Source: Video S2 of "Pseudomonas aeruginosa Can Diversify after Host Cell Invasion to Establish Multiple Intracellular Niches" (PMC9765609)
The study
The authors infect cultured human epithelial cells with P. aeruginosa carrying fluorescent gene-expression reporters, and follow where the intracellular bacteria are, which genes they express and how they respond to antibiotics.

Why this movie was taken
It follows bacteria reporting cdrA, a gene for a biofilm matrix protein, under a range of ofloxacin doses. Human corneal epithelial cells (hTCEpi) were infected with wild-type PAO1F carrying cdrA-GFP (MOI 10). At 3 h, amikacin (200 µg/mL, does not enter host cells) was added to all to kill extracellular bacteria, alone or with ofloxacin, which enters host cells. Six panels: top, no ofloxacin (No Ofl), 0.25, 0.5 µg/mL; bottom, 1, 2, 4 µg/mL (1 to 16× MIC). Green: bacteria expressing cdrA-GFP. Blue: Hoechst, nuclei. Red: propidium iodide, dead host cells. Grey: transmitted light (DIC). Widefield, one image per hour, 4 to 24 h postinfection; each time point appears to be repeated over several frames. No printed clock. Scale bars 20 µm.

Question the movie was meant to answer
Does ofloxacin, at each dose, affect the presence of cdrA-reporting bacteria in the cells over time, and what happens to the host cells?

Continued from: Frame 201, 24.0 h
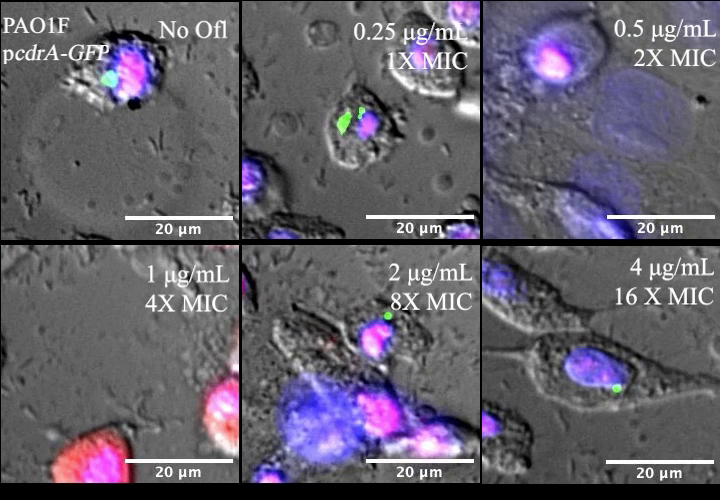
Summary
Corneal epithelial cells shelter internalised *P. aeruginosa* from amikacin, while ofloxacin can follow the bacteria inside. The cdrA promoter marks bacteria in a biofilm-like state. At 4 h hosts were sealed and reporters scarce; by 7 h reporters appeared at every dose, some moving with host nuclei. The 0.25 µg/mL group enlarged from 6 h and gained a second site by 12 h, probably through growth. The 1 µg/mL focus grew to about 3 µm by 12 h, and the untreated group enlarged slowly. At 2 and 4 µg/mL rods became compact spots that did not expand after 12 h.

Hosts first blebbed reversibly. Propidium iodide then entered all six reporter hosts: at 0.5 µg/mL (13 h), 0.25 (14 h), 4 (15 h), 1 (16 h), 2 (18 h) and without ofloxacin last (22 h). Smooth bulges preceded it at 0.25, 1 and 2 µg/mL and without ofloxacin. The 4 µg/mL host stayed spread with about half the nuclear dye seen at 0.25 µg/mL. The cause is not reported here; in this cell type bacteria with or without type III secretion can kill (PMC10597407). The 0.5 µg/mL reporter was gone by 17 h, the 1 µg/mL focus by 19 h, and the 0.25 µg/mL main group shrank from 17 h, each after its host leaked.

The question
Partly answered. Ofloxacin did not eliminate cdrA reporters in these cells: at 24 h they remain without drug and at 0.25, 2 and 4 µg/mL, but are not visible at 0.5 or 1 µg/mL. Loss therefore does not follow dose. Apparent reporter area rose about eightfold at 0.25 µg/mL (6 to 12 h), more than threefold at 1 µg/mL (10 to 15 h) and about fourfold without drug (6 to 15 h), but not at 2 or 4 µg/mL after 12 h. Ofloxacin limiting growth at the top doses would fit, but areas also widen with brightness. Host membranes failed with and without ofloxacin, the untreated one last. One small field per dose, focus changes and lasting GFP prevent conclusions about dose effects or bacterial viability: in HeLa cells, ofloxacin-treated bacteria stay fluorescent for hours, whereas amikacin soon causes lysis and GFP loss (PMC5930308).

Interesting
1. Reporters vary in how long they outlast host leakage: at 0.25 µg/mL they stay for about ten hours while shrinking, at 4 for nine and at 2 for at least six, but at 0.5 and 1 µg/mL they vanish within four. Amikacin entering through the breach could cause the losses; matrix, a surviving vacuole or dead bacteria retaining GFP could explain the persistence. The timing is fairly clear, the cause unknown. Test with unstable GFP, a bacterial viability dye, vacuole markers, matrix mutants, and removal of amikacin before hosts leak.

2. Smooth bulges precede dye entry in four reporter hosts and in a 2 µg/mL cell without reporters; the untreated one swells to about 32 µm. A companion recording of a mutant lacking type III secretion also shows a smooth bulge hours before dye entry, so that system is not required. Cortical detachment followed by osmotic swelling could explain this. The sequence is fairly sure, the mechanism is not. Image membrane and actin markers, vary osmolarity, and block caspase-4, which speeds death in these cells (PMC10597407).

3. Reporting rods become compact spots at 1, 2 and 4 µg/mL, but only the 1 µg/mL spot enlarges. Vacuolar packing could explain that one, while tilting or spheroplast formation, which occurs under levofloxacin (PMC10896071), could explain the others; I have low confidence in any one. Use confocal stacks with membrane and cell-wall labels, and wash out the drug to test regrowth.

